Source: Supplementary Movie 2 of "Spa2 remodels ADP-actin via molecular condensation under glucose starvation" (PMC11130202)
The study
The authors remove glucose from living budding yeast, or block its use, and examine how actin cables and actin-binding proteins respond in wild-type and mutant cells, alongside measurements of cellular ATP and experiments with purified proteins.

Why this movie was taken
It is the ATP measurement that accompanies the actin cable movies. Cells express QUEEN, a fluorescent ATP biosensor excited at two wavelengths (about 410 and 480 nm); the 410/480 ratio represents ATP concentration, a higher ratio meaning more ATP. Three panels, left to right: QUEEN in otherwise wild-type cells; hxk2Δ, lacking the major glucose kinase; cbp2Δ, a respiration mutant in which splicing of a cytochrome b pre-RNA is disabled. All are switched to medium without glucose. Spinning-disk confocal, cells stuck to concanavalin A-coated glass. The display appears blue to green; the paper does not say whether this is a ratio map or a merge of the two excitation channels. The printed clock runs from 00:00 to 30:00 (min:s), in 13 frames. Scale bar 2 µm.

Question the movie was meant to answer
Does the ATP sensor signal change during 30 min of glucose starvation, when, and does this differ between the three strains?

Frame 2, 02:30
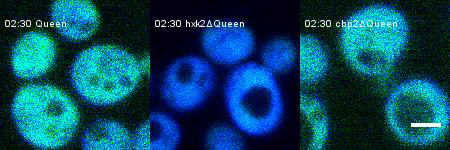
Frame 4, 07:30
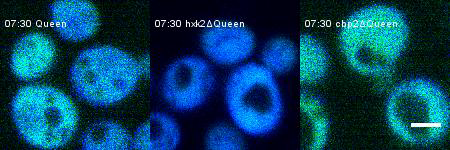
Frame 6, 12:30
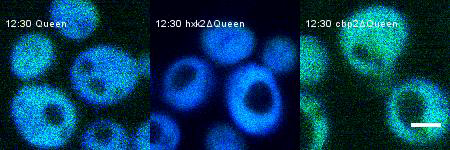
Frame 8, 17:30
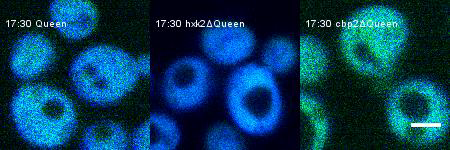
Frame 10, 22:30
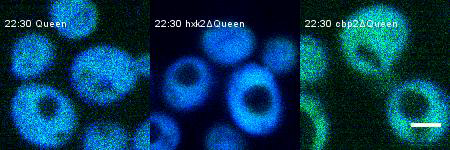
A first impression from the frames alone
Neighbouring wild-type cells recover on separate timetables, one by a near-step and two by a slow ramp. Seen: all followed wild-type cells shift toward the presumed low-ratio state by 02:30. The cell with several small vacuoles regains most of its loss in one interval, by 05:00. The small cell and the large one below it fell further and need until about 22:30 to 25:00. All share the same medium and field, so a uniform focus, lamp or medium change cannot produce this. Inference: cells may differ in respiratory capacity, stores or cell-cycle stage, or recovery may be threshold-like, with cells that fall deeper switching to a slower route because restarting metabolism itself costs ATP. A population assay would average this into a smooth or flat curve.

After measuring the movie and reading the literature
Neighbouring starved yeast regain energy at different speeds
In one view of six wild-type yeast cells losing glucose, all six energy-sensor signals dip by 2.5 minutes, then two adjacent cells take about 20 minutes to return to the level that three others, and probably a fourth, reach within about 5 to 7.5 minutes.

The cause cannot be tested in this movie: there is no mitochondrial, pH, lineage or cell-cycle readout, and only six wild-type cells in one field. What can be tested is whether their recovery timing differs, and it does.

I measured background-subtracted blue and green per cell, leaving out vacuoles. In 6 of 6 wild-type cells blue falls and green rises by 02:30, as expected of a ratiometric sensor losing ATP. The many-vacuole cell then goes from B/G 1.07 to 1.53 by 05:00. The small cell and the large one below it are still at 1.02 and 1.09 and reach about 1.6 only at 20:00-22:30. Green alone, scarcely clipped, gives half-recovery of 1.7 min [1.5-1.9] against 7.3 [6.5-8.4] and 5.1 [4.4-5.9]. Two edge cells are also fast; a third is fast on B/G but too noisy on green. So 2 of 6 are slow, 3 are fast and 1 is probably fast.

Several results weaken the reading. Blue rises again in the many-vacuole and large lower cells but stays flat in the small cell, so its rebound rests on green. Fast cells drift down late, which helps all six to converge. The 'near-step' is a time constant near 2 min seen every 2.5 min. 'Fell further' rests on one sample, in which a fast and a slow cell were almost equal, so a depth threshold is not supported. The slow cells are neighbours, so local medium or shared lineage remains possible.

The other panels argue against a technical cause: hxk2-delta cells decline slowly without the dip, and cbp2-delta cells drop and stay near 0.65. The rebound therefore probably needs respiration, as the paper says. Unequal respiratory readiness is the simplest reason for unequal speed, at about 50%, by inference.

The paper plots single cells at 5 and 30 min, not trajectories, and a word search found no discussion of individual recovery. Its review file shows the first two minutes. I read the Supplementary Fig. 1 legends but did not view its panels, nor review Fig. R1.

The nearest paper opened shows arrestors and recoverers diverging within seconds of glucose removal, set by earlier mitochondrial state. What is left as new is a spread in speed among cells that all regain most of the ratio within half an hour. Two single-cell papers that may contain this could not be opened. I rate it a new case of a known kind, needing many cells and denser sampling.

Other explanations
1. Local environment (about 20%): the two slow cells are adjacent at the left. For: grouping, no flow record. Against: all six dip in the same interval; left and right halves of #2 move alike. Not excluded.
2. Shared lineage (a form of the best explanation): adjacent small and large cell could be daughter and mother; PMC13622002 reports states stable over several divisions. No lineage record.
3. Cytosolic pH, alone or mixed (about 15%): pH falls on starvation and recovers on ATP:ADP-like time scales in recoverers. Against: acidification generally dims 480 nm excitation of GFP-type chromophores (established knowledge), whereas green rises here. No pH control found; it would still be cell-to-cell variation.
4. Other intrinsic differences (stores, cell-cycle stage, ATP demand) (about 10%): nothing here tests them.
5. Focus, drift, bleaching, scaling (about 5%): a common cause cannot give cell-specific timing; isolated #3 moves about 1 pixel, no repeated frames; 6 of 6 measured hxk2-delta cells show no comparable dip, only slow decline to a mean of 0.75. Bleaching or clipping may shape late levels and the flat blue of #2.

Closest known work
Nearest opened: PMC13622002 (preprint). Glucose to galactose, PercevalHR ATP:ADP and pH in single cells; arrestors fall further and do not recover, recoverers fall less and rise, set by pre-switch mitochondrial state. Same: isogenic cells diverge soon after glucose loss, shallower fall goes with recovery. Differs: another sugar supplied, ATP:ADP sensor, recovery over hours. Left as new: a spread in rebound speed among cells that all recover within 25 min with no sugar supplied (2 slow of 6).
PMC10793178 (opened in part): single-cell ATP sensor, no subpopulations at the diauxic shift; cites Botman 2020, whose title reports heterogeneity during nutrient transitions, and Bagamery 2020 (neither opened, so they may already contain this).
PMC8594939 (opened in part): single-cell pH splits at glucose exhaustion; slower, pH not ATP.
PMC9018071 (opened in part): QUEEN time-lapse, transient ATP dips in ATP-homeostasis mutants.
PMC4811765 (opened in part): bulk ATP falls about 70% and stays there; cbp2-delta collapses. Differs from the rebound seen here.
PMC13131599 (preprint, opened in part): bulk ATP falls by 15 min, about 60% by 90 min.
PMC4185378 (opened in part): QUEEN sensor and cell-to-cell ATP diversity in bacteria.

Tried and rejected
Clipping as the cause of timing: rejected, since green alone gives the same order. Drift or repeated frames: rejected. Bleaching as the dip and rebound: rejected, hxk2-delta only declines slowly. Half-cell discs crossed vacuoles in #3, #4 and #5 and are usable only for #2; thresholded areas of #2 and #4 failed because they merge. Dip depth as predictor: confounded by the 2.5 min sampling. Actin movie as proxy: cables brighten at 02:30 and thin by about 10:00 in two large WT cells, two small cells too dim. Searches for the yeast QUEEN paper and Bagamery 2020 did not return them.

